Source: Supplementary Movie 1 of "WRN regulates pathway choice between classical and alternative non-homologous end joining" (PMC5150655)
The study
The authors use repair assays, end-resection assays and laser microirradiation of human cells to test what WRN does in the repair of DNA double-strand breaks, including how it relates to the repair proteins MRE11 and CtIP.

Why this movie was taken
It follows two tagged proteins in the same living cells. U2OS cells co-express mCherry-WRN (left panel, orange) and YFP-MRE11 (middle panel, yellow-green); the right panel is the merge. A 435 nm laser makes double-strand breaks along a short track in the nucleus. White arrows are not explained in the caption; they probably mark the laser sites. Spinning disk confocal imaging. The printed clock runs from about -6.5 s to 5 min 0.7 s, with zero presumably the laser hit. The methods give 10-20 s between images for similar recordings; the interval here is not certain. Scale bar 6 µm.

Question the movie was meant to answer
Does the distribution of WRN and of MRE11 change at the laser-damaged sites, and if so, with what timing for each?

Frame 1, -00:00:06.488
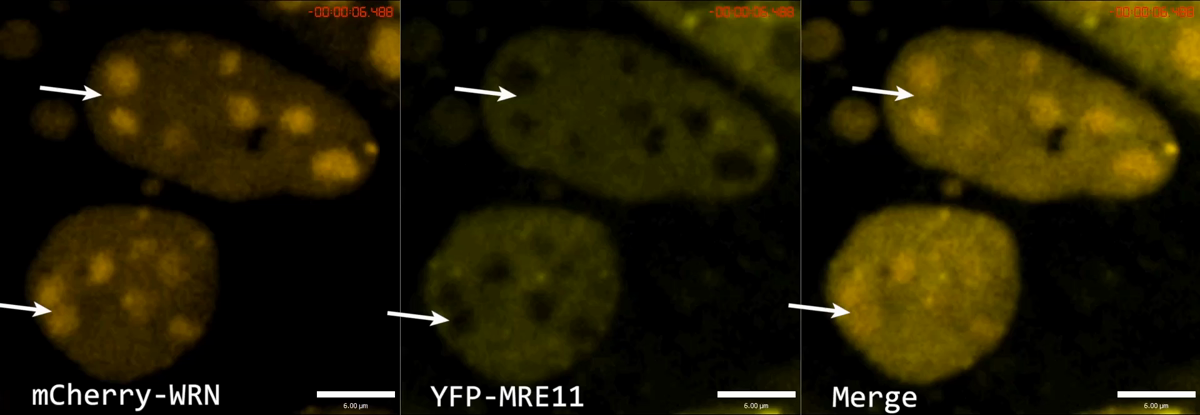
These two U2OS nuclei hold their repair proteins in the resting, pre-damage arrangement. WRN is a RecQ helicase that also carries an exonuclease. MRE11 is the nuclease of the MRE11-RAD50-NBS1 complex, which binds broken DNA ends early and, with CtIP, starts trimming them into the single-stranded tails needed for homologous recombination. The laser will cut DNA along a short track in each nucleus, testing whether each protein leaves its current location to gather there, and which does so first.

About 6.5 s before the hit, WRN fills the nucleoplasm and is concentrated in several rounded bodies. MRE11 is also nucleoplasmic but leaves dark holes matching those bodies, which marks them as nucleoli. Other work shows that unstressed cells keep much of their WRN in nucleoli, and that it can be released after damage, so this pool may act as a reserve. A few small MRE11 foci, one at the tip of the elongated nucleus that also contains WRN, are probably spontaneous damage or the telomere-associated PML bodies common in U2OS, which maintain telomeres by recombination. Neither protein forms a track near the arrows, so this is the baseline, although WRN-rich nucleoli close to them could be mistaken for recruitment later.

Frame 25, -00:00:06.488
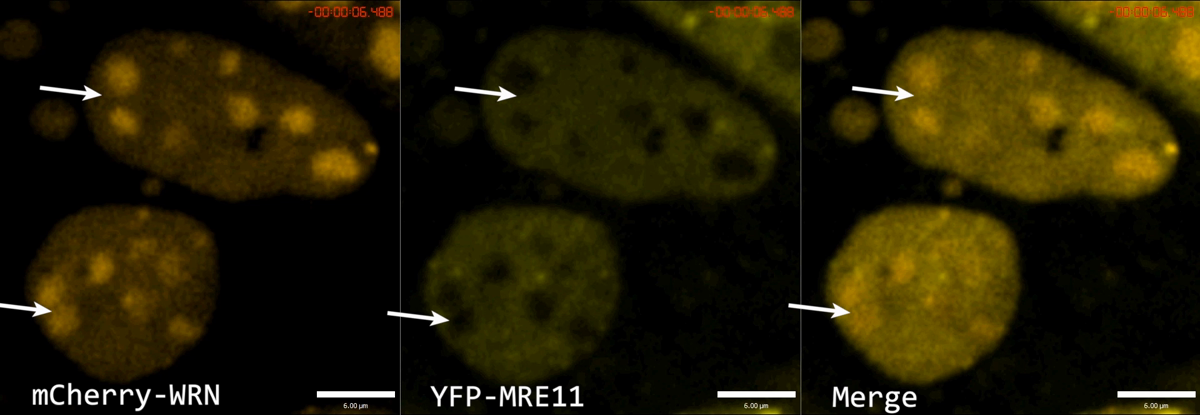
WRN and MRE11 are still in their resting arrangement, and the clock still reads 6.5 s before the hit, so this is the same time point held on screen. WRN remains concentrated in the nucleoli, MRE11 remains excluded from them, and neither has gathered into a track. Because no biological time has passed, the match says nothing about how stable this arrangement is or how fast either protein exchanges between nucleolus and nucleoplasm.

The baseline does show where recruitment will be easiest to judge. In the elongated nucleus the arrow ends in nucleoplasm between two nucleoli, where both proteins are diffuse, so a new local rise there would be convincing. In the rounder nucleus it ends at the edge of a nucleolus already rich in WRN and poor in MRE11, so a WRN gain there could be masked.

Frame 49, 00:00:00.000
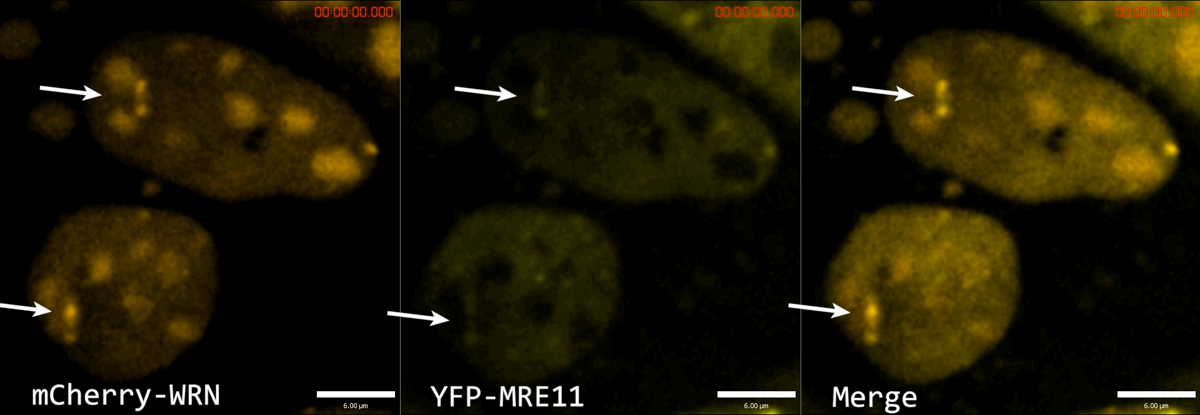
WRN has gathered on the damaged DNA in both nuclei by the image stamped zero, the first to show the laser's effect, so it arrives within the roughly 6.5 s since baseline. It forms short, beaded tracks, in nucleoplasm beside two nucleoli in the elongated nucleus and against a nucleolus in the rounder one. Laser-induced fluorescence is an unlikely source: a companion recording of cells with mCherry but no WRN shows no such track at zero. Other work finds full-length WRN reaching laser breaks within a second, through its HRDC domain and without needing PARP1 or Ku80 (PMC3927811, PMC7947261), so direct binding to DNA ends is likelier than capture by PAR.

MRE11 has only begun to arrive. A thin, faint track lies on the same line in both nuclei, about twice the adjacent nucleoplasm but far weaker than WRN's. Its signal has more than halved close to the tracks and fallen by roughly 30% across each nucleus, against about 14% in an unirradiated neighbour, so the 435 nm pulse probably bleached YFP. That could hide early arrivals, so WRN's lead is not yet proof of order.

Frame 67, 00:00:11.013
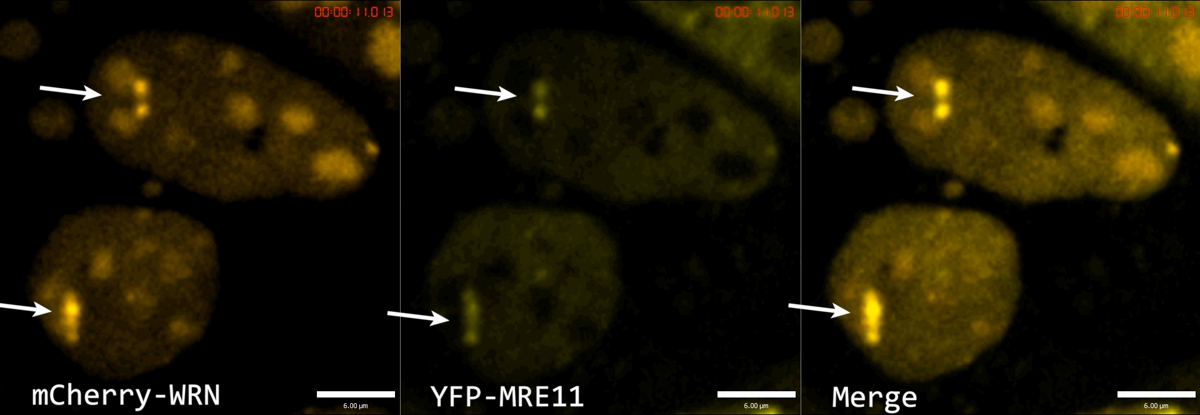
MRE11 now loads strongly onto the damaged DNA in both nuclei, turning the faint tracks of the zero image into clear ones by 11 s, so the breaks hold both the helicase and the resection nuclease. Its signal rises roughly threefold, as two spots in the elongated nucleus and a line in the rounder one. These match the WRN beads, as expected if both proteins bind the same clustered damage, though overlap at this resolution does not show they bind each other. WRN bleed-through is unlikely, because WRN-rich nucleoli remain dark for MRE11.

WRN has also kept accumulating, nearly doubling and making the track in the rounder nucleus broader and nearly continuous. MRE11 probably arrives through direct end binding by its complex, or PAR; γH2AX-MDC1 retention usually builds more slowly. WRN is still ahead as a share of the signal it has gained, but bleached YFP and this coarse sampling leave the molecular order uncertain. Most nucleoli keep their WRN, so nucleoplasmic protein probably supplies much of this early gain.

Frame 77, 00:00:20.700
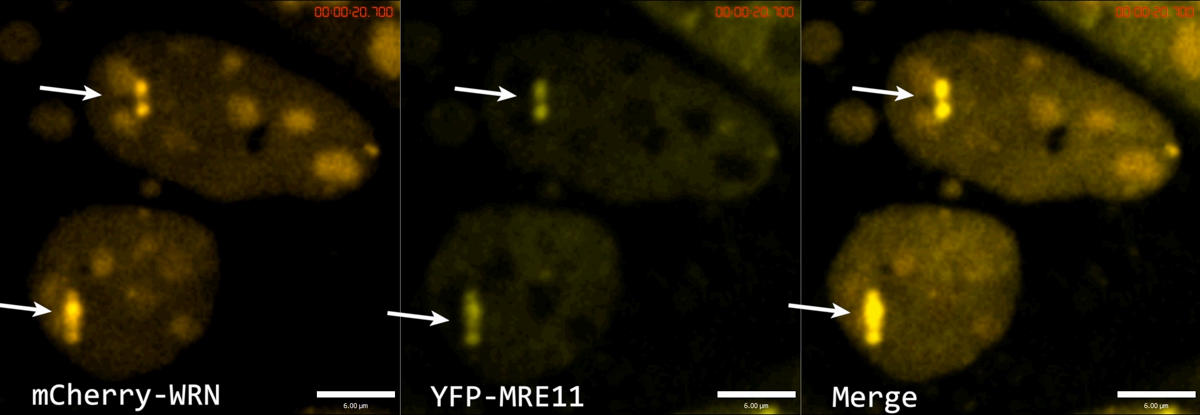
WRN and MRE11 both keep loading onto the broken DNA, MRE11 at the faster relative pace. Over these 10 s MRE11's track signal grows by roughly 60% in both nuclei: the pair of spots in the elongated nucleus brightens, and the beaded line in the rounder nucleus becomes nearly continuous. WRN gains more slowly, roughly 10-20%, but its bright area grows by about half in each nucleus. The elongated nucleus's WRN track is still below the display limit, so that gain is directly readable there.

WRN's slowing could mean its quickest binding sites are filling, while MRE11 complexes keep finding ends. Exchange of bleached MRE11 for fluorescent molecules could add to its rise, but mixing alone would not lift the tracks above the surrounding nucleoplasm. The tracks stay short and narrow, so binding remains confined to the damaged chromatin. Distant nucleoli still hold WRN, with no clear release yet.

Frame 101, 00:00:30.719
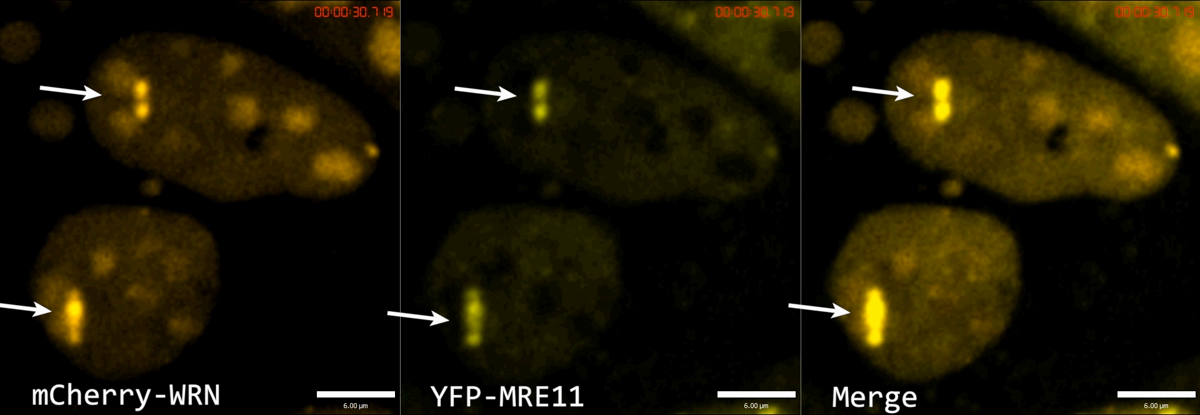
MRE11 and WRN both continue to build up on the damaged DNA. MRE11's track signal rises by about another 30% in each nucleus. WRN rises by roughly 5-15%, with a larger bright area in both nuclei, so its binding has slowed without stopping. MRE11 outside the tracks has dropped since the zero image by about 27% in the rounder nucleus and 16% in the elongated one, against about 12% in an unirradiated neighbour. Imaging bleach therefore explains part of this fading, but capture at the track probably also draws down the free pool, most clearly in the rounder nucleus.

WRN is not displaced as MRE11 loads: the two proteins still share the same beads. This suggests they can occupy the same damaged chromatin, probably with individual molecules exchanging, but it does not show that resection has begun, since no marker of single-stranded DNA is present. Distant nucleoli of the elongated nucleus retain WRN. Those of the rounder nucleus have faded slightly, together with the nucleoplasm around them, so release cannot be separated from focus or bleaching.

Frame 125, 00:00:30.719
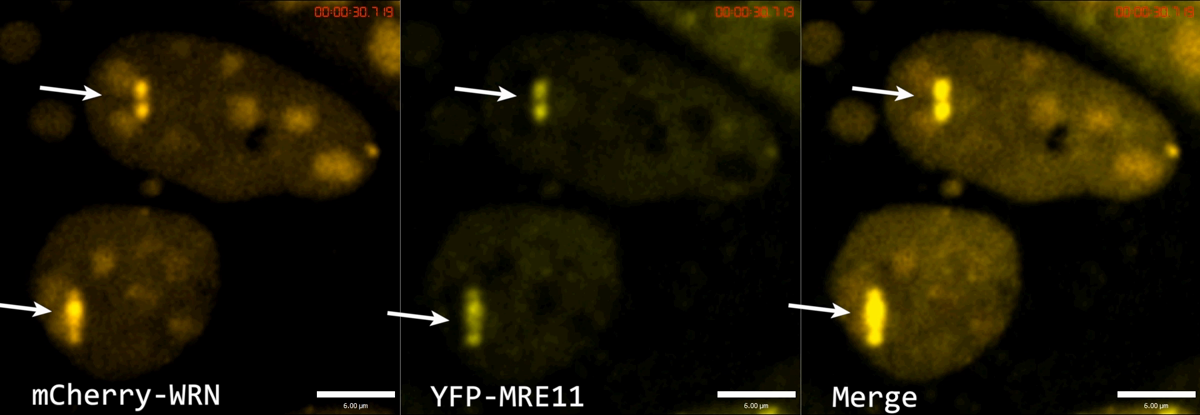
WRN and MRE11 are still at the 30.7 s stage of the response. The clock has not advanced, so this is the same time point held on screen, and the unchanged tracks cannot be read as stable binding or as a sign that loading of either protein has stopped.

The held view does refine one earlier point: not every MRE11-poor hole is a WRN-rich nucleolus. In the elongated nucleus, one small irregular pocket beside the nucleoli lacks both proteins, so it is probably a cytoplasm-filled fold of the nuclear envelope or a dense body that excludes them. The WRN-rich, MRE11-poor bodies still fit nucleoli. At the damaged chromatin the two proteins share the same beads, so this co-enrichment differs from their separation at nucleoli and is not simply a place where every nuclear protein looks brighter. How long each protein keeps loading has to wait for the next new time point.

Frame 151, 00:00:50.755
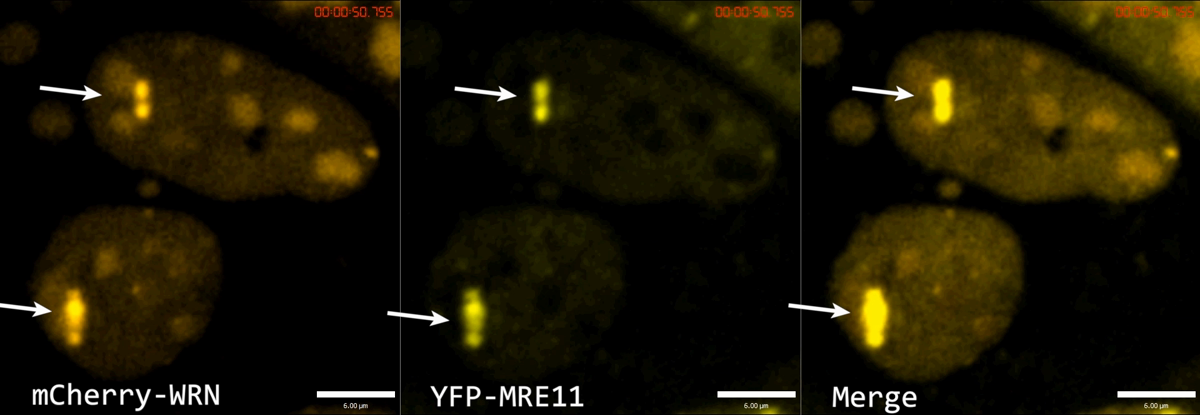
WRN and MRE11 both keep accumulating on the damaged DNA to about 51 s, with MRE11 gaining faster. Over these 20 s MRE11's track signal rises by about 40-45% in each nucleus, and its bead pair in the elongated nucleus and line in the rounder one start to merge. WRN rises by about 10-15%, its bright area grows by about a third, and the gap between its beads in the elongated nucleus begins to fill. That track is still mostly below the display limit, so the WRN gain is real and its binding has not reached a plateau.

WRN's slower climb probably reflects continued net binding after its quickest sites have filled. MRE11 probably keeps finding ends, perhaps helped by early γH2AX-MDC1 binding of its partner NBS1. Growth of both proteins on the same beads gives no sign that one displaces the other. Nucleoli in the rounder nucleus look somewhat dimmer, but nucleoplasmic WRN dims there too, so this is too uncertain to read as nucleolar release.

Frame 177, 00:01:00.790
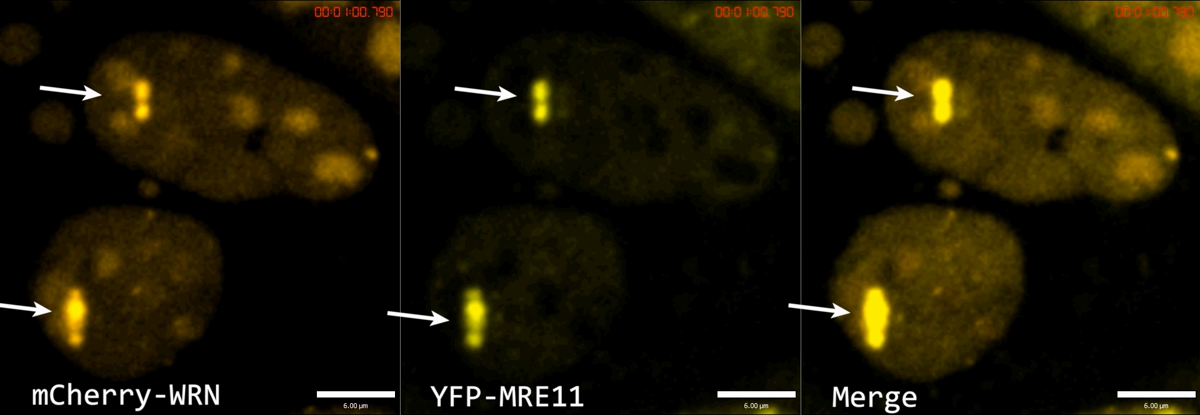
WRN and MRE11 both still gain on the damaged chromatin at one minute, by smaller steps. MRE11's track signal is about 10-15% higher than at 51 s in both nuclei and WRN's about 4-7% higher, so the difference in pace continues. Neither protein shows dimming at the beads. A slow net gain fits binding that still slightly exceeds release, but cannot tell whether individual molecules stay or exchange.

MRE11's nucleoplasm dims further, by more than in the unirradiated neighbour, consistent with net capture from the free pool on top of imaging bleach. The visible tracks are about 3.6 µm long in the elongated nucleus and 4.8 µm in the rounder one, essentially as at 51 s. There is therefore no visible sign of the proteins spreading along flanking chromatin, although short-range spreading would be unresolved. Distant nucleoli of the elongated nucleus remain WRN-rich, while those of the rounder nucleus are fainter than before the laser.

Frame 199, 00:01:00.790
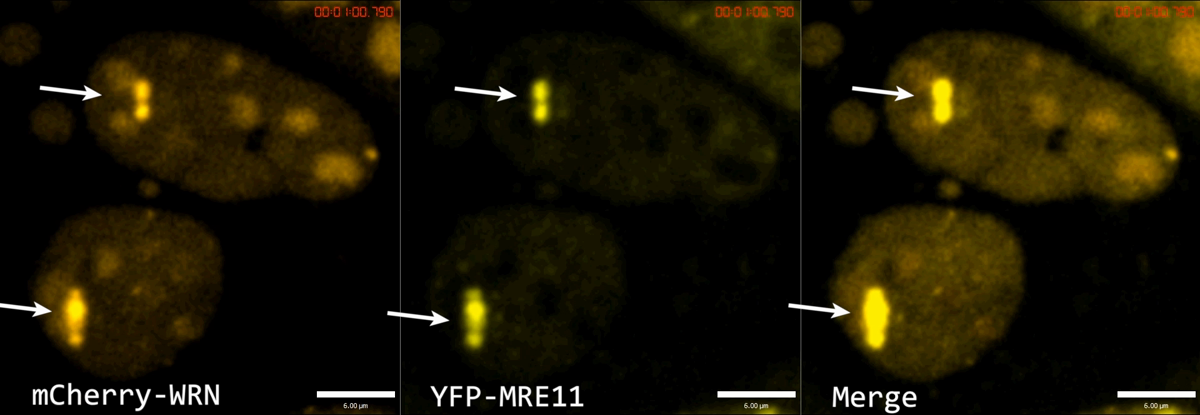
WRN and MRE11 are still at the one-minute stage of the response. The clock has not advanced, so this is the same time point held on screen, and the unchanged tracks say nothing about whether either protein has finished loading.

The held view does show how local the response is. In the elongated nucleus, the small focus at the far tip, present before the laser, still holds WRN at about its starting level and only weak MRE11 signal, so damage elsewhere has not visibly stripped WRN from that site. If it is a telomere-associated body or spontaneous damage, its WRN is probably held by local binding partners or replenished as fast as it leaves. One small WRN spot deep in the rounder nucleus stands out more than before, but it was already faintly visible at baseline. Apart from haze close beside the tracks, no clearly new foci appear elsewhere, which fits capture of mobile protein at the cut chromatin rather than a nucleus-wide change in binding.

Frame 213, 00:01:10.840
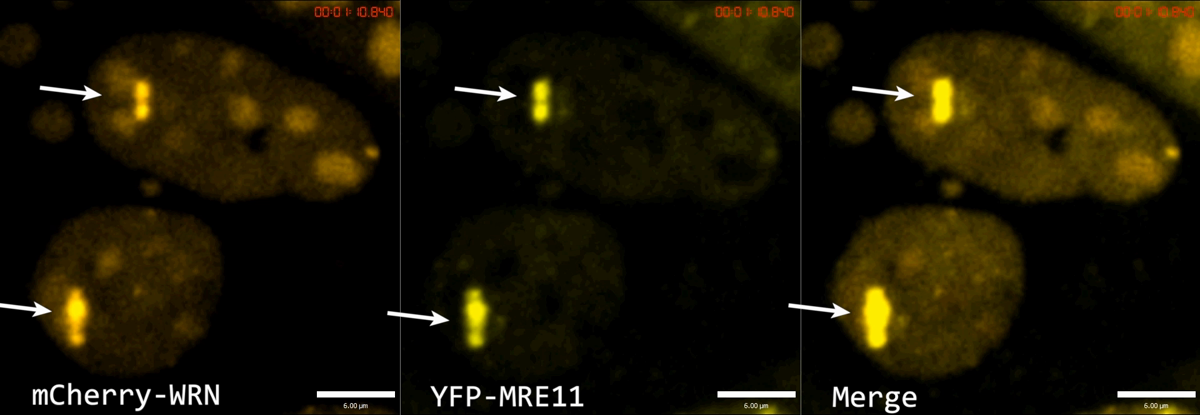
MRE11 is still building on the damaged chromatin at about 71 s, while WRN changes little over this one interval. MRE11's track signal is about 10-15% above that at one minute, with a larger bright area in both nuclei. Its steps are smaller than over the first 30 s, but loading has not yet come into balance with release. WRN's tracks gain only 1-2%, within frame-to-frame variation, so this step alone does not show that its slow climb has ended. MRE11's brightest beads now touch the display limit, so its rise is read from their flanks and spreading bright area.

A faint MRE11 patch beside each track, on the side facing the nuclear interior, is a little clearer than at one minute; WRN there is too close to background and to the track's edge to judge. The offset, a little under 2 µm, is similar in both nuclei. An optical ghost of the track, or weaker damage from stray laser light, is therefore as plausible as MRE11 on flanking chromatin, and I would not call it spreading.

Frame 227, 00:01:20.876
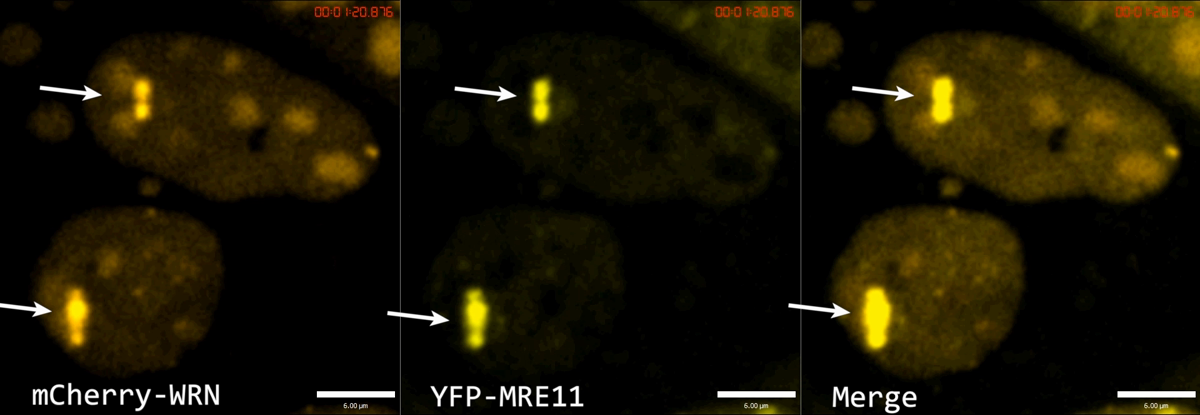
WRN and MRE11 both make a further small gain on the damaged chromatin at about 81 s, so recruitment is slowing but has not given way to simple maintenance. MRE11's track signal rises by about 6% and WRN's by about 4%, each with a larger bright area in both nuclei, and the two still share the same beads. Single steps this small are close to frame-to-frame variation, but they point the same way for both proteins and both cells. MRE11's gains are shrinking, as expected if accessible ends or free complex are running low. The movie cannot show whether MRE11 is cutting DNA at this stage.

The faint MRE11 patch beside each track is essentially unchanged in both nuclei and has not extended. That gives no support to progressive spreading into flanking chromatin, while an optical ghost or weak secondary damage remains possible. WRN also stays in the elongated nucleus's larger nucleoli and at its tip focus.

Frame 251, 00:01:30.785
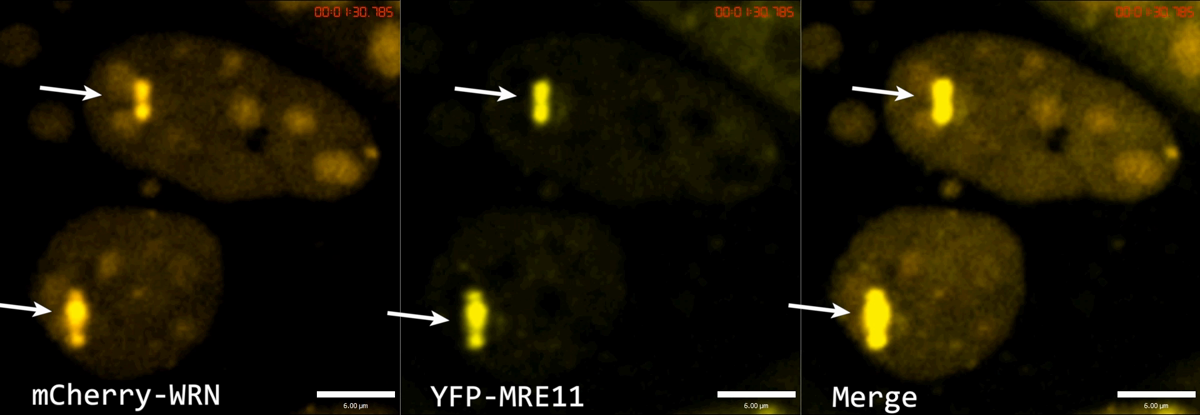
WRN and MRE11 both continue their slow gain on the damaged chromatin at about 91 s, each rising by about 5-7% in both nuclei. MRE11's bead pair in the elongated nucleus is now joined on screen, because the waist between the beads has reached the display limit. WRN's waist is brighter too and still below that limit, so its filling-in is a real increase in bound protein.

MRE11 outside the tracks has fallen since the zero image by about 40% in the elongated nucleus and 55% in the rounder one, against about 25% in an unirradiated neighbour. Imaging bleach therefore contributes, but the larger loss in the irradiated nuclei probably also reflects capture at the damage.

The WRN focus at the far tip of the elongated nucleus is dimmer than at 81 s, and the small WRN spots in the rounder nucleus have softened, so focus drift or bleaching is likelier than release toward the damage. The faint MRE11 patches beside the tracks persist. The elongated nucleus's larger nucleoli remain WRN-rich.

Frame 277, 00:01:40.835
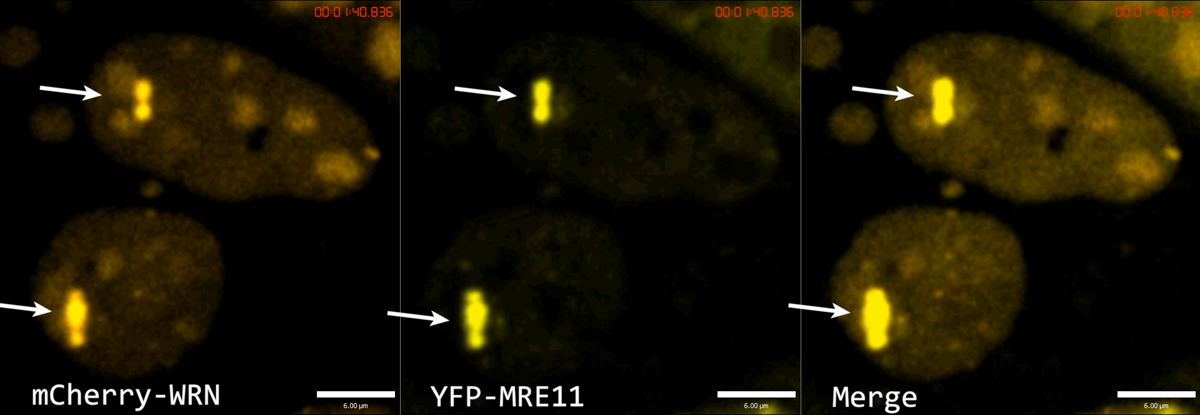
WRN and MRE11 each gain a little more on the damaged chromatin at about 101 s, on the same beads in each nucleus. MRE11's track signal rises by about 5%, and WRN's by roughly 3-8%, so neither protein shows net loss and both still load slowly.

MRE11's nucleoplasmic signal has faded a little more, enough that its nucleolar holes are harder to see. Part of this is imaging bleach, since an unirradiated neighbour also fades, and bleaching should dim the bound YFP as well. A track that still brightens therefore implies that newly arriving MRE11 more than replaces what is bleached at the damage, whether by net loading or by exchange with unbleached molecules. The movie cannot separate these two.

The faint MRE11 patches beside the tracks have not spread. WRN's tip focus stays at its lower 91 s level, and the larger nucleoli of the elongated nucleus still retain WRN.

